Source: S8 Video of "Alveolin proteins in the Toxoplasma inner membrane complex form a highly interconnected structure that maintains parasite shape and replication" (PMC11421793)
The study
The authors knock out IMC6, a protein of the cytoskeletal network under the parasite's inner membrane complex, and examine parasite shape, movement, invasion and replication. They compare wild-type parasites, the knockout (Δimc6) and a complemented strain (IMC6c), in which full-length, V5-tagged IMC6 under its own promoter is put back into the knockout.

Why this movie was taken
It is the close-up view of IMC6c in the 3D motility assay; other close-ups show wild-type and Δimc6. Extracellular parasites, mechanically released from host cells, are in a Matrigel-based gel in a flow cell. Single greyscale panel with dark side borders, no colour marker. Methods describe brightfield imaging with a 60X objective, in stacks of 21 slices 1 µm apart; whether the movie shows one plane or a combination of planes is not stated. The printed clock runs from 0 to about 100 s over 120 frames (about 0.84 s apart). Scale bar 10 µm.

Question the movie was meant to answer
How do parasites of the complemented strain move, if at all, in a 3D gel, and what paths do they follow?

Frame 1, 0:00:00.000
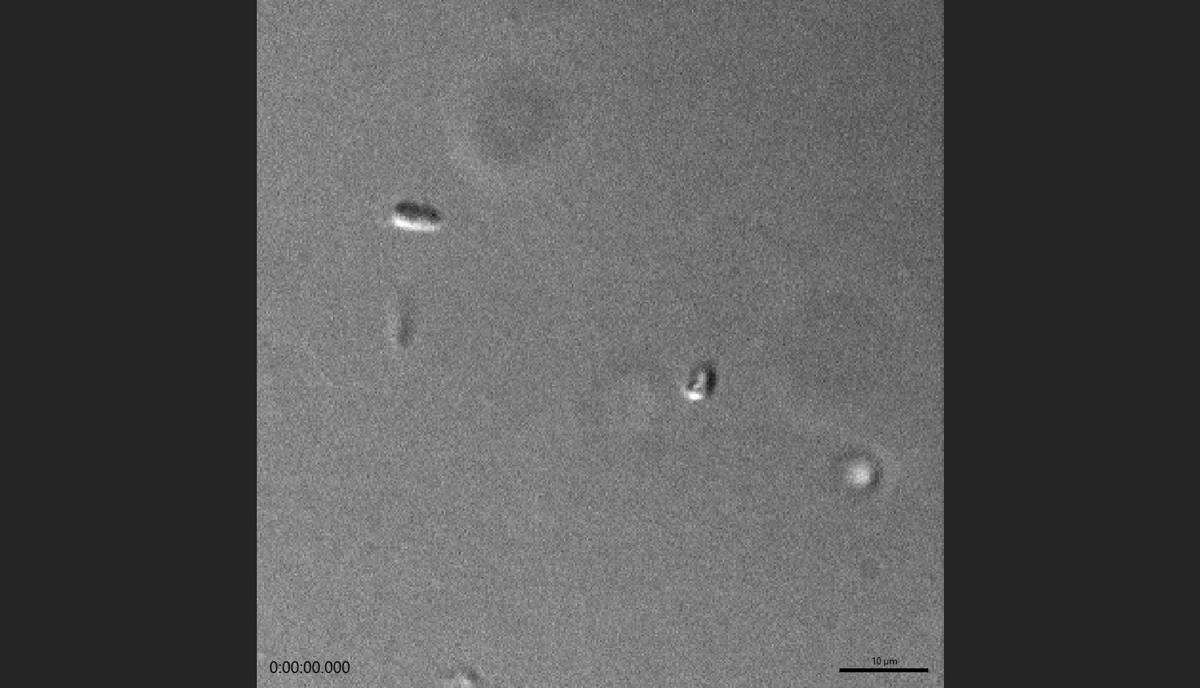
These are Toxoplasma tachyzoites, crescent-shaped cells about 6-7 µm long that have no cilia or pseudopods and move by gliding. In the current model, adhesins secreted at the apical end grip the surroundings, and a myosin motor anchored in the inner membrane complex drives actin and the attached adhesins rearward, so the cell moves forward. Beneath that complex, the alveolin network, which includes IMC6, stiffens the cell, and subpellicular microtubules spiral along it. In other 3D gel studies, wild-type tachyzoites follow corkscrew-like paths, which probably depend on this curved, chiral body. The complemented strain tests whether restored IMC6 supports such movement; this movie alone cannot show rescue without the wild-type and knockout movies.

At time zero the parasites lie separately, at different depths and orientations in the gel. One lies nearly flat in focus, an elongated cell about 6 µm by 2.5-3 µm, so its body has kept a polarised, non-spherical form. A faint elongated cell beside it is probably a parasite out of focus. Near the middle, a shorter profile suggests a tilted parasite, while the round bright body farther off could be a parasite seen end-on, a rounded cell or debris. Which cells are gliding, and which end leads, cannot be told from one frame.

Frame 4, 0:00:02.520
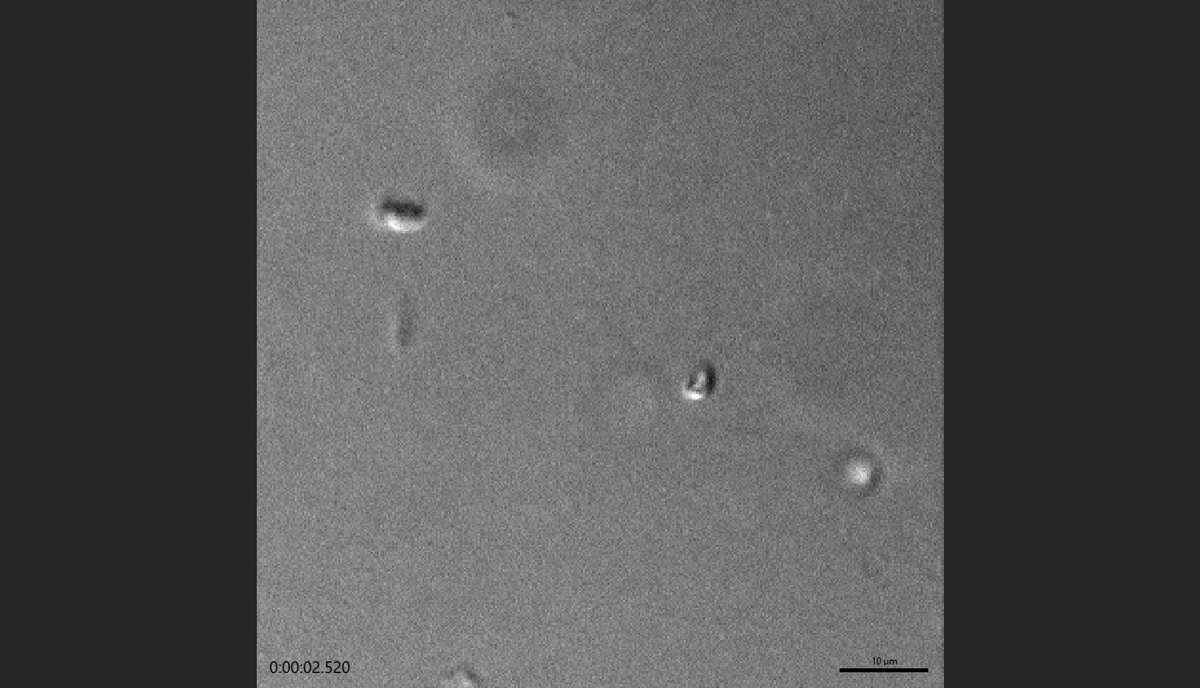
The flat-lying IMC6c parasite is gliding: it advances along its long axis by about 1.7 µm in 2.5 s, roughly 0.7 µm/s, moving the same way at every step. The end pointing away from the mid-field parasite leads, so that end is presumably apical, with the motor there drawing adhesins rearward against the gel. The other parasites and the round body hold their positions, which argues against flow or stage drift and points to the cell's own traction.

As it advances, its profile becomes somewhat shorter and broader, and its leading end grows hazy by 2.5 s. The cell is probably pitching out of the focal plane, perhaps while rolling about its long axis, as expected at the start of a corkscrew turn. Bending of the body could look similar, and this stretch is too short to show a helix.

The stationary cells may be pausing, unattached or inactive; many tachyzoites in such gels are still at any given moment.

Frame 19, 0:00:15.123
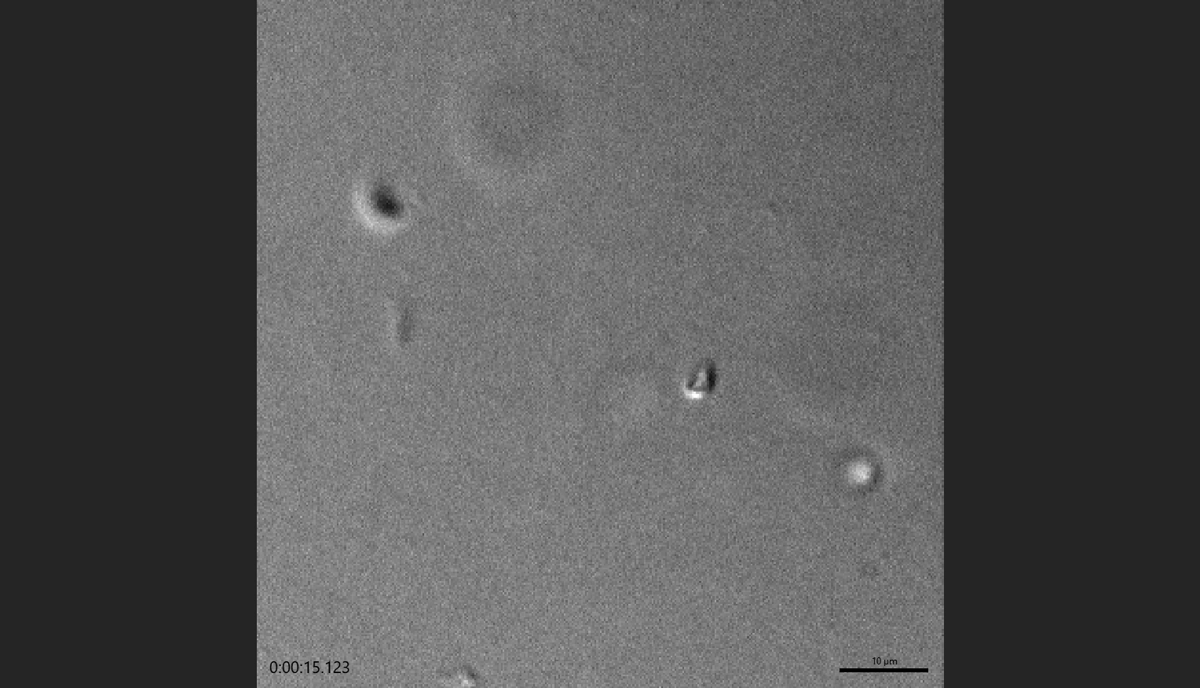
The gliding IMC6c parasite has stopped after a short burst. It moves a further 2 µm or so, mostly by 5 s, while its profile shortens, rounds and blurs. A small turn follows by about 7-8 s, and its long axis then lies obliquely to its starting direction. That fits the earlier reading that the cell is pitching out of the focal plane, probably with some roll. From about 8 s to 15 s its position, tilt and blur stay the same; continued travel in depth should have changed the blur, so this looks like a real pause.

The visible run is only around 4 µm, less than a body length, with a turn but no completed helical loop, so a corkscrew path is not yet shown. Tachyzoites are known to glide intermittently. Here the motor may have lost its activating calcium signal, adhesion may not be turning over, or the gel may be blocking the cell; the frames cannot separate these. The neighbours remain still.

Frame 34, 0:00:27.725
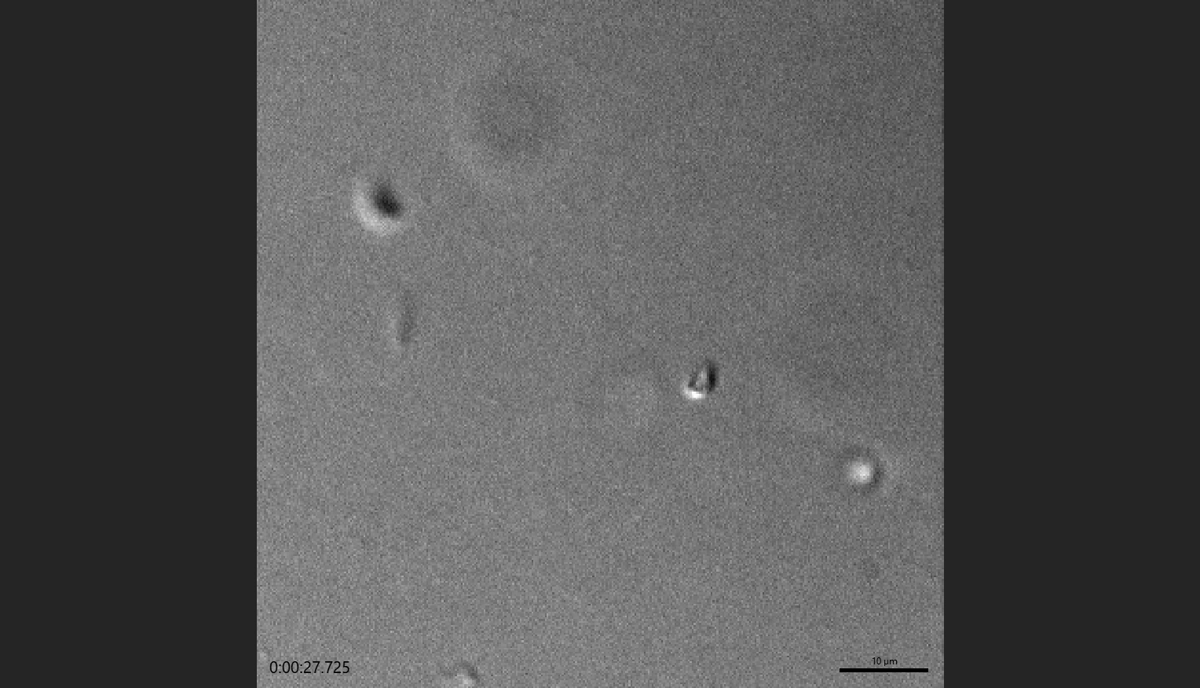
The IMC6c parasite that glided earlier stays at rest. Its position, oblique tilt and blur do not change between 15 and 28 s, so the pause that began at about 8 s has now lasted roughly 20 s, more than twice as long as the burst before it. The cell neither slides back nor swings round, so something is holding it, either adhesins still bound to the matrix or simply the gel mesh. A stable grip without rearward transport of the adhesins would produce no travel, but these frames cannot show whether the motor is off or stalled against resistance.

The mid-field parasite, the faint elongated cell and the round body also keep their places and outlines, so no other cell has started to move. In other Matrigel work, wild-type tachyzoites also pause for variable times along their paths, and only about half move at all within a minute (PMC3906025), so this stillness alone does not point to a motility defect in the complemented strain.

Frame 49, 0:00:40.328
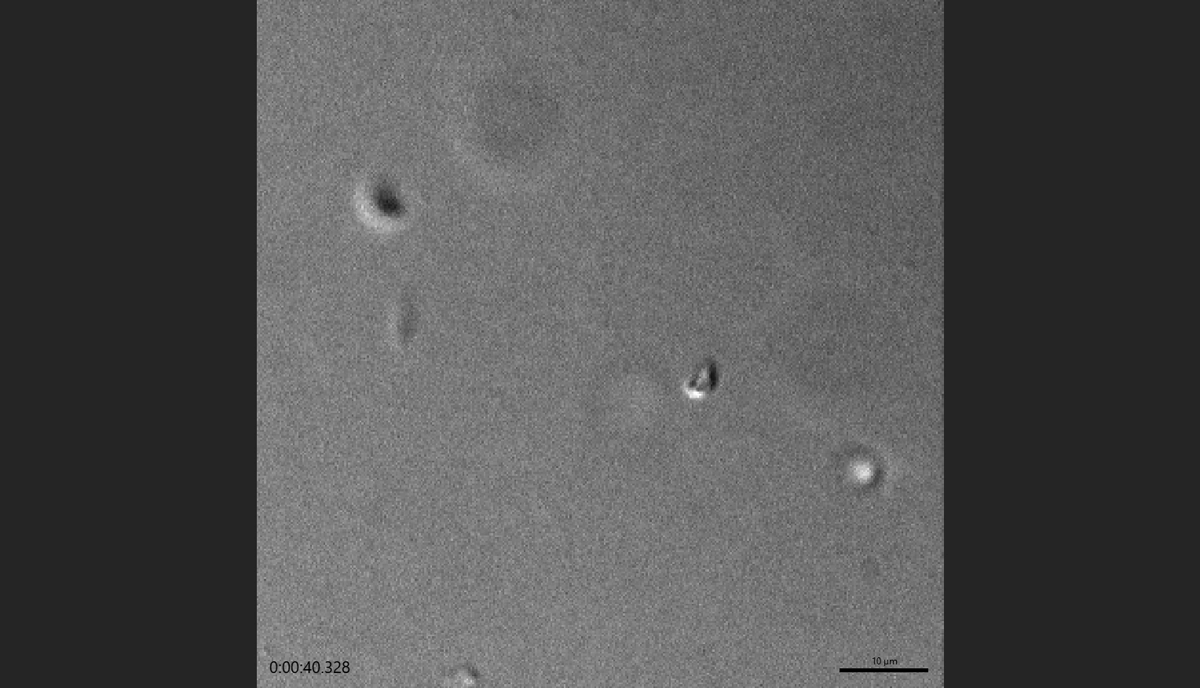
The IMC6c parasite that glided at the start is still at rest, with the same position, oblique tilt and blur from 28 to 40 s. Its pause has now lasted about 32 s, after a burst of only some 8 s including the turn. The mid-field parasite, the faint elongated cell and the round body also stay put, and no cell visibly bends or rolls.

The round body, which may not be a living parasite at all, is held just as steadily. The gel mesh alone could therefore hold the cells in place, so the resting parasite's stillness is not evidence that its adhesins remain bound. Nor does the stillness reveal whether the motor is off or stalled. The path recorded so far remains one short run with a turn, too little to judge whether this strain moves in a corkscrew.

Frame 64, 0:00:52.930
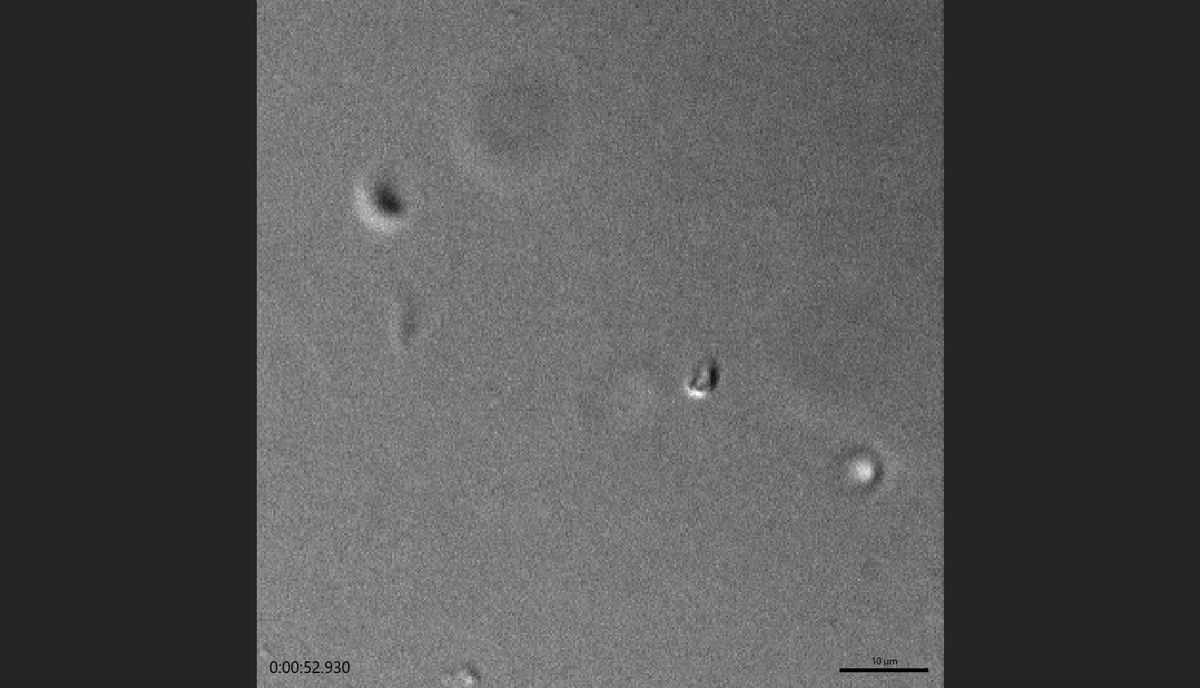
The IMC6c parasite that glided at the start has not resumed: its position, oblique tilt and blur are unchanged from 40 to 53 s, so its pause has lasted about 45 s. The mid-field parasite and the round body also stay in place. The faint elongated cell varies slightly in contrast and apparent length but makes no sustained advance, so there is no sign that it has begun to glide.

Roughly halfway through the recording, this strain has shown one early run with a turn followed by rest. That run shows that at least one complemented parasite can power movement in the gel, but its short path still cannot establish a corkscrew. The resting cell also keeps a steady tilt, without visible rocking or repeated flexing. A motor pulling hard against an obstacle might produce such movements, so an inactive motor is perhaps a little more likely, though a firmly confined cell could stall without visibly moving.

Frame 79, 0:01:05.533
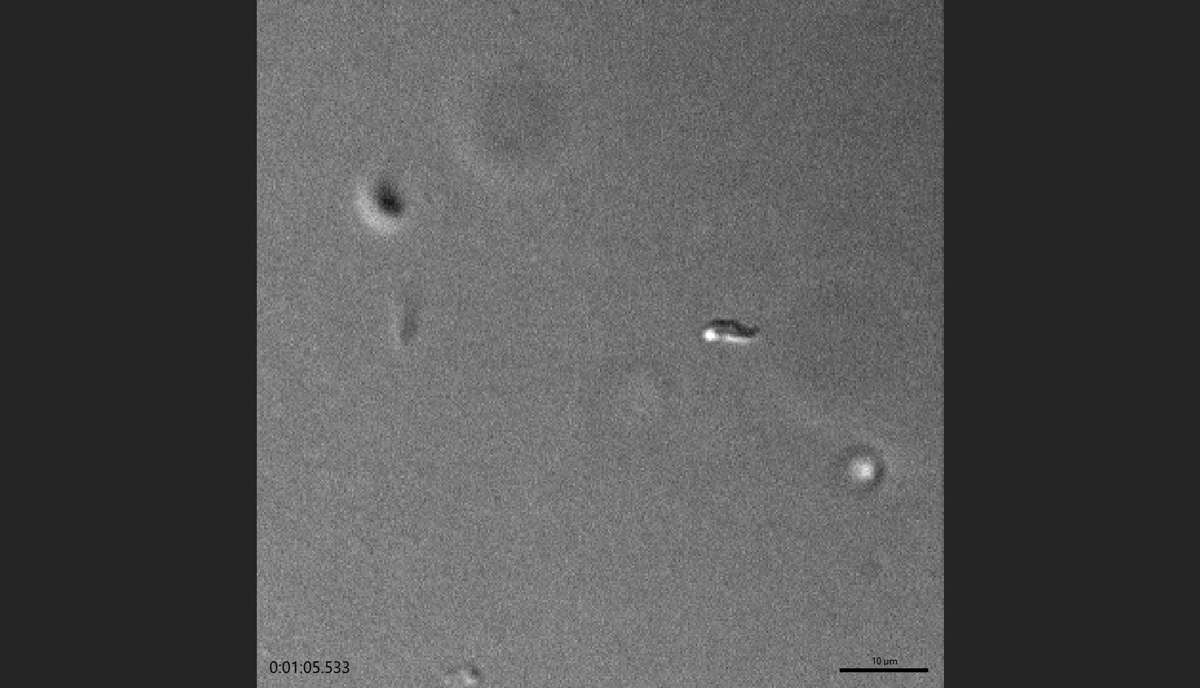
The mid-field IMC6c parasite, still for nearly a minute, has begun to glide. Its front tapers from about 55 s, and from 57-58 s it extends a narrow leading end, presumably apical, and advances at roughly 1.2 µm/s. A waist appears behind the front by 59 s and stays at the same place in the gel, within about half a micrometre, until 60.5 s while the cell moves forward through it. In other work, wild-type tachyzoites form constrictions at the apical end that stay fixed in the matrix while the body passes through; these mark rings of inward pull, argued to be adhesive grips rather than gel pores (PMC9839348). The waist here is probably such a ring, although this movie shows no force or adhesion.

After 3-4 µm the front veers by about 90° and travel slows. At 62-64 s the body is sharply bent, with the rear still on the old heading, and by 65.5 s the rear has largely followed it round. The cell now lies nearly flat, about 6 µm long, which supports the earlier view that its short profile was tilt. The alveolin-lined cortex bends and largely straightens within seconds, so it is flexible yet holds its form.

This start shows the cell's long rest was reversible. The turn suits part of a corkscrew, without a full loop. The earlier glider and other neighbours stay put.

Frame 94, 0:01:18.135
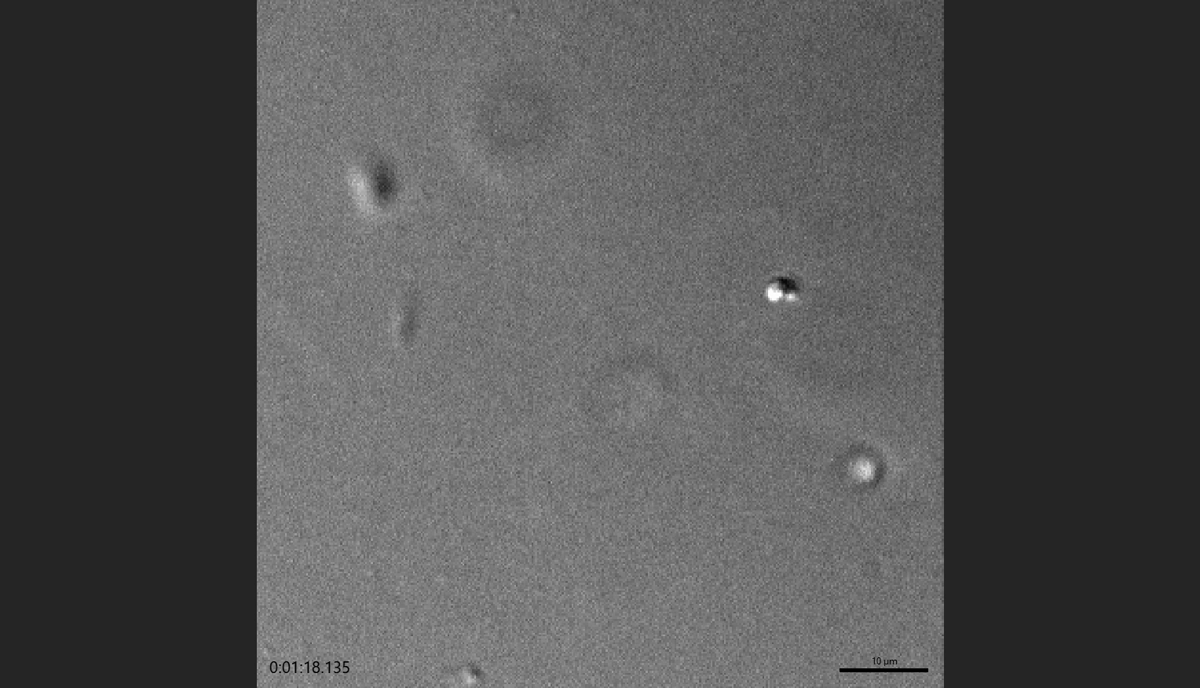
Two IMC6c parasites are now gliding. The mid-field cell keeps moving, and from about 68 s its front swings by some 60-70°, the body flexing and the rear following by 72 s. A notch forms just behind its front at 69 s and keeps its place in the gel until about 71 s while the cell slides past it by roughly 2 µm, so it reaches mid-body. That repeats the fixed waist seen as the cell set off, nearly a body length farther along, and makes an adhesive ring a better explanation than tilt, though a tight gel pore is not excluded.

The cell covers about 7-8 µm overall, at roughly 0.6-1 µm/s until 73 s and then about 0.4 in projection. From 74 s its front leans back toward the old heading while the profile shortens, becoming nearly round by 78 s. It is probably pitching steeply out of plane, perhaps with the body folded as in its first turn, rather than losing its shape. Alternating turns with changing tilt are what a corkscrew should look like from the side, though depth and handedness are unmeasured.

The first glider also resumes near 71 s, after about a minute at rest. It lengthens and shifts about 2 µm, so its stop was reversible; renewed calcium-driven motor activity is a plausible cause, but release from an obstacle remains possible. The round body and faint elongated cell stay put, ruling against flow.

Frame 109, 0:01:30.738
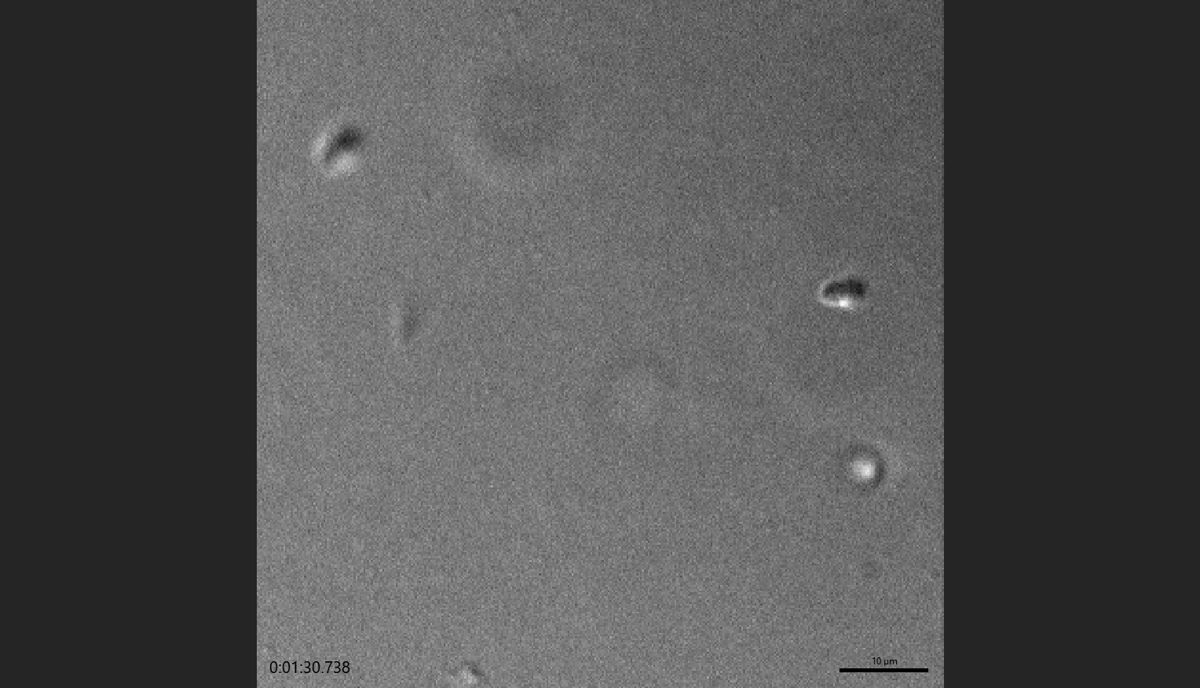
Both active IMC6c parasites keep gliding, and the mid-field cell's path looks increasingly like a corkscrew seen from the side. It regains about 6 µm of length by 81 s on a new heading, so its round profile was tilt or folding, not lasting loss of shape. It then almost halts until 83 s, moving only about 0.25 µm/s. From 84 s its front turns and it bends into a crescent; the inner side of the bend keeps nearly the same place in the gel as the body slides round it, and the rear has lined up by 86-87 s. Most of the further 7 µm or so of travel comes in this burst, at about 1 µm/s. From 89 s it slows and its profile shortens again, so it is probably pitching out of plane.

A fixed bend suggests that the cell is again passing through a held site, probably a ring of adhesion. Wild-type tachyzoites in Matrigel also advance in bursts, with the path curving most when they are slow (PMC3906025). Repeated swings to alternate sides of one overall heading fit a chiral body rolling as the motor pulls it forward, though depth and handedness remain unmeasured.

The first glider moves about 5-6 µm, too far for mere release from an obstacle, so its motor is probably working again. Its profile rounds near 87-89 s, then reorients, consistent with pitch and roll. The two travel in roughly opposite directions while the other objects stay put, so each cell supplies its own traction.

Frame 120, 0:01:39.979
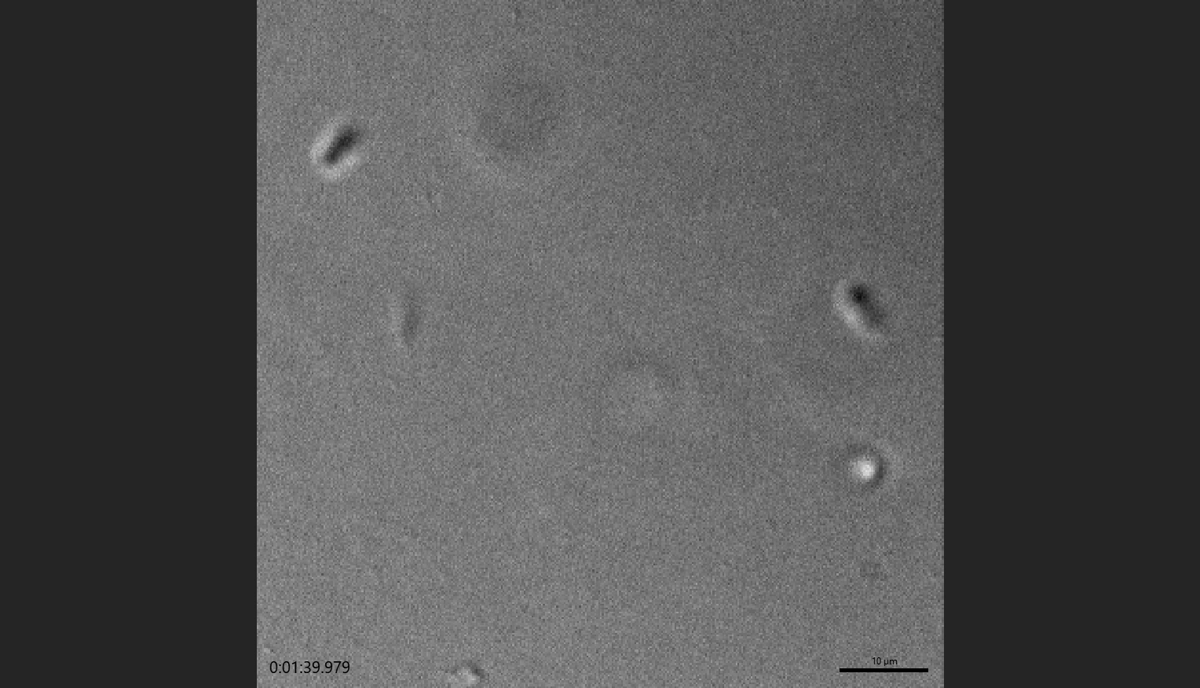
The mid-field IMC6c parasite makes another steep turn but hardly travels. Its profile shrinks to a compact, nearly end-on view by 92-94 s, then elongates from about 96 s to 6-7 µm on an axis about 50-60° from its last heading. Its centre shifts only about 3 µm, with almost no advance after 98 s. The emerging end is presumably the front swinging into a new direction, although a body pivoting about a held end would look similar. The growing blur suggests a change in depth. Its full length returns again, so the cortex keeps its form through repeated tilting.

The first glider reorients slightly by about 92 s, then stays put, consistent with another pause in stop-and-go gliding. The other objects do not move.

Over 100 s, two complemented parasites powered runs with turns and changing tilt, probably corkscrew-like in the mid-field cell. Testing that needs depth tracking, and judging rescue needs the wild-type and knockout movies.

